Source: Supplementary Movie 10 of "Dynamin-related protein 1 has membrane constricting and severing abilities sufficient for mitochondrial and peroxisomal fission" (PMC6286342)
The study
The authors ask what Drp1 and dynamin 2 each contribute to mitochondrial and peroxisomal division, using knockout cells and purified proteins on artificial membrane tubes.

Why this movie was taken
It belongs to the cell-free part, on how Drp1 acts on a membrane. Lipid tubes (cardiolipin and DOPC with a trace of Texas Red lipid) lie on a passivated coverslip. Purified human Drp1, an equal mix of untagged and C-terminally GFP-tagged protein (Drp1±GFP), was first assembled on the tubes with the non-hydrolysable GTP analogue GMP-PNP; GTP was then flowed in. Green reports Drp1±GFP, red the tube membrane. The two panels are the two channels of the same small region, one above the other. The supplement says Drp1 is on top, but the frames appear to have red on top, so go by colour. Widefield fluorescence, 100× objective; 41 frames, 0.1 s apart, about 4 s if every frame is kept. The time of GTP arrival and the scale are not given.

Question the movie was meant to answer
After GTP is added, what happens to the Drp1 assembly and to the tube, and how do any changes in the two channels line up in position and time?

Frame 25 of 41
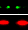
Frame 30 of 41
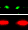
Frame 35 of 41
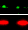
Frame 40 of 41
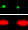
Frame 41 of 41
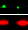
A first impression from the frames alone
A Drp1 remnant travels one way from the cut tip to the widest visible membrane, then stops. Frames: after recoil ends the cluster keeps moving away from the tip in nearly every frame, makes one larger step at 30-31, and is almost still from about frame 35. It stops off the tube axis near the broadest visible part of the bulge. Its outline also changes from tall (22-23) to compact (25-28) to slanted (30-31), as a rigid piece tumbling might. Established knowledge: dynamin-family polymers generally favour narrow, highly curved membrane. Inference: travel toward flatter membrane and an abrupt arrest argue against a closed collar or free diffusion. An open collar fragment that rolls, is carried by surface lipid flow, or is pulled by a link to Drp1 farther along could behave this way.

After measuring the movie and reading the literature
Cut Drp1 fragment drifts inward, then stops
In one filmed cut of a Drp1-coated membrane tube, one of the two Drp1 fragments left the cut end, shifted about 0.9 micrometres inward to one side of the swollen tube and stopped, while the other stayed at its tip; whether it moved as bare protein or as a folded coated membrane stub cannot be told.

What cannot be tested comes first. There is one split-scaffold event in the available movies, no lipid tracer, and no way to see whether the fragment encircles membrane. The mechanism therefore stays open.

What is seen: the membrane parts under the Drp1 scaffold near frames 19-21 and leaves a Drp1 spot on each side. The left spot moves 5.55 px inward by frame 37, about 0.9 um at an inferred 0.16 um/px, while its membrane tip moves 0.5 px. Thirteen of 16 steps are inward (p=0.009), though frames 21-30 alone do not reach significance (p=0.058). One 1.6 px jump falls at frames 30-31, and from frame 35 the spot is still to within noise (0.105 px). The right spot stays within about half a pixel, so stage drift is excluded. Thus 1 of 2 fragments travels, in 1 event; in Movie 9 the intact scaffold does not.

Parts of the first reading fall away. The stop at the widest membrane rests on a saturated, nearly flat outline cut by the frame. The tumbling is within simulated noise. Much of the earlier sideways motion follows the swaying tube; only the final offset, about 0.7 px, exceeds it.

The test that mattered was whether membrane moves with the Drp1. It does in part: red on the upper flank, where the spot sits, shifts with it over frames 31-41 (r=0.76), and the lower flank does not (r=0.21); single steps do not correlate. This favours a coated membrane stub that folds or slides along the bulge, like the bent coated end in Movie 9, at about 0.4. A bare open patch released by resorption of its stub is next (0.25). The right fragment, which loses 45% of its signal while its tapered tip shrinks, seemed to support it, but within each half of the series the link is weak or reversed. Lipid flow is possible: the left-edge scaffold disappears while red fills in, mostly before the main travel. Unbiased diffusion fits poorly (P about 0.01), but from one track chosen after viewing.

The paper counts 9 split scaffolds of 35 and shows this event only to +0.2 s in Fig. 7c. Fig. 5 shows Drp1 strongly prefers tubes but also sits on flat bilayer. The nearest known result is freely diffusing DRP1 oligomers on mitochondria, with MID49/51. What is left as new is a single post-fission fragment, without adaptors, leaving its cut tip: modest, and not yet a mechanism.

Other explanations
(1) Bare, non-encircling Drp1 patch released when its stub is resorbed (0.25). For: red beyond the tip falls from 723 (frame 23) to 370 (31) as the spot leaves; Drp1 signal is kept (about 1700 to 1900, clipped). Against: red co-movement. The contrast with the right fragment is weaker than it looks: right Drp1 falls about 45% (1650 to 890, frames 32-36) and the taper shrinks (r=0.74, frames 21-41), but r is -0.53 within frames 21-32, 0.63 (p=0.07) within 33-41, and -0.18 for steps. The taper was already shrinking before the loss.
(2) Carriage by lipid flow or bulge displacement (0.2). For: left-edge Drp1 falls from 818 to 86 (frames 17-30) as red fills that edge (r=-0.93). Against: that shift is mostly over by frame 23, the main travel is frames 24-35, and the tip then moves about 0.5 px. Internal flow untested.
(3) Diffusion bounded by the tip, then sticking (0.1). Driftless model with matched step variance: P=0.010 for net travel, 0.02 for 13/16 inward; net travel plus arrest at most 3e-4 over five D values, but that feature was chosen after viewing and sticking was not modelled.
(4) Pull through a link to the left scaffold (0.05). For: green tail from frame 35. Against: left-edge green is lowest during the travel.
Rolling or tumbling: no evidence beyond noise. Stage drift and repeated frames: excluded.

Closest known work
Nearest: PMC13364638 (opened, passages): DRP1 oligomers diffuse freely along mitochondria in cells (D=0.003 um2/s), stall at preconstricted sites, with MID49/51. Same: mobile Drp1 assembly on wide membrane. Differs: cells, adaptors, no cut end; here purified Drp1, step variance equivalent to D about 0.04 um2/s, stops off narrow membrane. What is left as new: one post-fission fragment leaving the cut tip.
PMC5780043 (opened, passages): GTP triggers longitudinal movement of dynamin-amphiphysin helices; differs: intact tubes, clustering, no fission in that preparation.
PMC5576516 (opened, passages): BAR scaffold moves with the vesicle during tube extension; differs: protein, external pull.
PMC7479153 (opened, passages): GFP-Drp1 forms disassembly-refractory oligomers; relevant to persistence only.
PMC13534707, PMC6281616 (opened by keyword): nothing on fragment migration found.
PMC6355196 (abstract only): simulated dynamin scaffold disassembly.

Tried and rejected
Rejected: stage drift (right spot still); repeated frames; tip retraction as the whole cause (tip 0.5 px, spot 5.5 px); tube sway as the whole cause of the y offset (0.15 of 0.88 px, though saturation damps this); tumbling from outlines (within simulated noise). Withdrawn after a check: the statement that no red follows the spot, and a tight link between right Drp1 loss and right taper. Not excluded: a weak tail lagging toward the tip in frames 32-35 means part of the fragment may have stayed behind. Movies 6-8 cannot serve as replicates (no Drp1 channel).

